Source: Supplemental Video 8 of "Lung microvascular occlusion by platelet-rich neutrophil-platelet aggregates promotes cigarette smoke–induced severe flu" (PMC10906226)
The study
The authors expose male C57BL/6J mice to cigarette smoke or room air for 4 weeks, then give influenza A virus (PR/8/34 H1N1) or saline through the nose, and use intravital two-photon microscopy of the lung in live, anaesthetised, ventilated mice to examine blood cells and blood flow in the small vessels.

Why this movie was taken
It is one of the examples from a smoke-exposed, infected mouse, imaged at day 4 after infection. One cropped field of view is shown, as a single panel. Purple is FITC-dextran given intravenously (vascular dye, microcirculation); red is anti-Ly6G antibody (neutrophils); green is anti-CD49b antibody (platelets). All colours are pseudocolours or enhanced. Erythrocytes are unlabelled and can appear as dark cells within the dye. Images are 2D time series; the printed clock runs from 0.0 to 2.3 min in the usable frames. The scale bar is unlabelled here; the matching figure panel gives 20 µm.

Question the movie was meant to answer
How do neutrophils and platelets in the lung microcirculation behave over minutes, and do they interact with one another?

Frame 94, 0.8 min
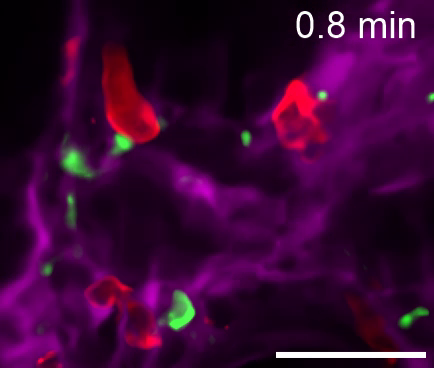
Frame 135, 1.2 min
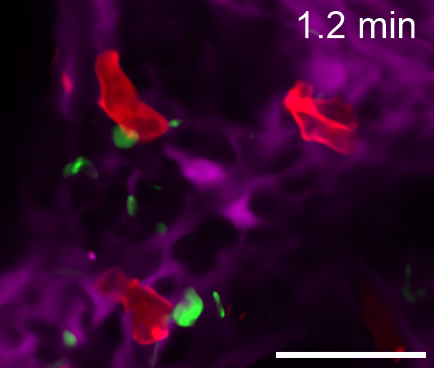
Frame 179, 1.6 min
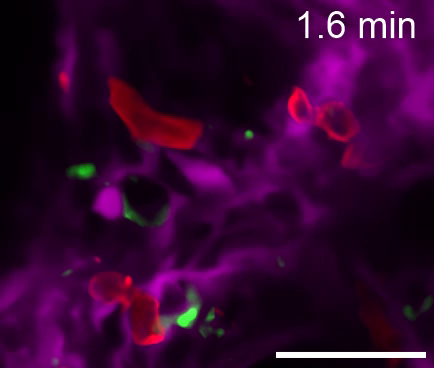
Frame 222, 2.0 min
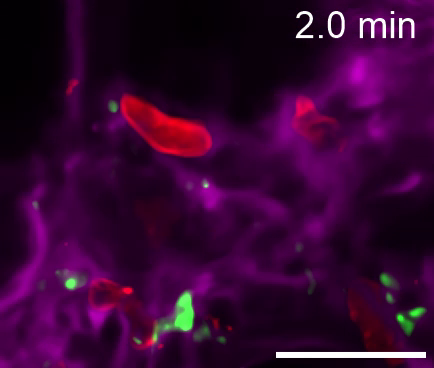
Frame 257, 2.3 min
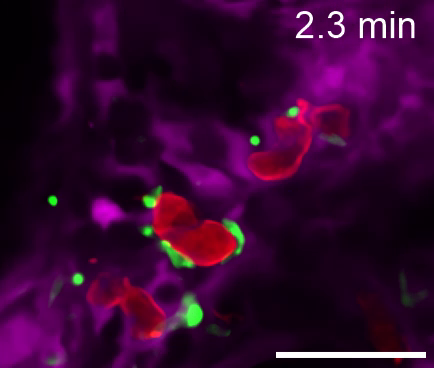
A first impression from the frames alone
A nearly bare neutrophil acquires an uneven platelet coat within seconds and stays in place with it. When a separate neutrophil comes into view below the right cell (frames 147-169) it carries almost no CD49b signal. At frame 191 only a faint CD49b edge lies on its upper margin. By frame 213 several bright CD49b bodies line its ends and lower margin, and the coat is still there at frames 235 and 257. The coat forms discrete patches with bare membrane between them. Neighbouring neutrophils in the same small network gain no such coat, so general platelet activation alone would not explain it. This cell may have become locally adhesive (for example through Mac-1 or PSGL-1 clustering after squeezing through a narrow branch), or it may have entered a vessel already lined with platelets. Whether coating causes the arrest or follows it is unknown.

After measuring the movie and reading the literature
Platelets gather on one settled lung neutrophil
In one smoke-exposed, flu-infected mouse lung, one neutrophil that settled in a small vessel already carried a few platelets when first clearly seen there and showed about three times more over the next 10-20 seconds by the movie's clock, but it cannot be shown to be the bare neutrophil seen earlier at that spot.

Three things limit this finding. The bare neutrophil and the coated one cannot be shown to be the same cell. A cell turning its coated side into the slice cannot be excluded in 2D images. And no rise of this size appeared among 25 crude neutrophil tracks in three other movies.

What is seen is this. Breathing moves the slice with a period of 5.56 frames, so I compared matched positions. In 4 of 4 bouts between frames 147 and 169, red profiles entering from the upper right carry no measurable platelets. The later resting place is then empty in 18 of 18 frames 170-187, with only slivers at the upper right. At frame 190 a neutrophil is there, with platelets already at both ends and on its upper margin.

Platelet signal per neutrophil area averages about 0.045 in its first four breathing cycles and 0.13 in the next nine, about threefold. The trend is positive in 6 of 6 analysis settings, and 9 of 10 early frames have more green in their best-matched late frame. Two of 16 close matches reverse, and there is a dip at frames 206-211. The cell is seen in 13 of 13 cycles but sweeps several micrometres with breathing. None of three neighbours rises; the upper left one loses signal, although the lower one has a platelet clump beside it that the ring measure largely misses.

The best reading is ordinary: one neutrophil carrying a few platelets stays and collects more. Whether arrest precedes coating, whether the platelets come from flowing blood, and any role of Mac-1, PSGL-1 or smoke are untested. Speed is uncertain too: the clock gives 10-20 s, but the paper's panels that appear to match frames 157, 207 and 251 are labelled 3, 6 and 10 min against clock times of 1.4, 1.8 and 2.2 min.

The source paper reports growth of platelet-rich aggregates in place and prints the nearly bare, partly coated and coated stages in Fig. 3B, without measuring one cell's gain. Its room-air stills show few platelets per neutrophil in 3 of 3 panels, but no rate. Earlier flu imaging saw platelets interacting with adherent neutrophils in lung vessels. What remains new is a single-cell time course, n=1, and a caution that continuity between two panels of Fig. 3B is not secured. Fast volumes following one neutrophil from arrival would settle identity, rotation and order.

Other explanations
(a) Rotation or deformation brings an already coated face into view. For: shape changes, the two reversals, the dip. Against: rise across several phases. About 22%; cannot be tested here.
(b) Slice position or slow focus drift alone. For: strong cyclic depth motion. Against: every early frame has a late match with tissue correlation 0.82-0.94 and 9 of 10 show more green. About 10%.
(c) Platelets already lining the vessel. Against: no comparable green pattern in phase-matched frames before arrival. About 5%.
(d) Splice or display rescaling. No duplicates; no phase break above 42 deg; neighbours do not rise. About 3%.
Separate question, identity of bare and coated cells: different, about 55%; same cell that backed out and returned, about 45%. For 'different': footprint empty 18 of 18 frames, and matched 163, 174, 185 empty. For 'same': profiles keep appearing at the upper right (168, 180, 186), and bare and coated cells sweep the same path. If the same, its first platelets were gained out of view.

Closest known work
Nearest opened: PMC10906226 (source), same movie, in situ growth of platelet-rich aggregates. PMC8632260 (opened in passages): intravital imaging of flu-infected mouse lung, platelets interact with adherent neutrophils and form large, dynamic aggregates; PAR4 antagonism reduces it. Same process; differs in no smoke and, in passages read, no coating time course of one arriving cell. Left as new: only the single-cell time course in n=1. Abstract only, not opened: PMC9738100 (platelet-neutrophil complexes, Klebsiella lung); PMC12867151 (platelets needed for stable neutrophil adhesion to immune complexes under flow, the reverse order).

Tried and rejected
Comparing only sampled frames was rejected because depth cycles every 5.56 frames. Drift alone was tested by tissue-matched frames. Threshold dependence was tested at 6 settings. Certain identity swap was withdrawn: one shuttling cell is possible. The earlier eightfold rise was narrowed to about threefold, because it rested on the first cycle. Video 7 as a repeat was withdrawn after per-cell tracking. Searches did not return primary papers on platelet nucleation on arrested neutrophils, so novelty may be overstated.

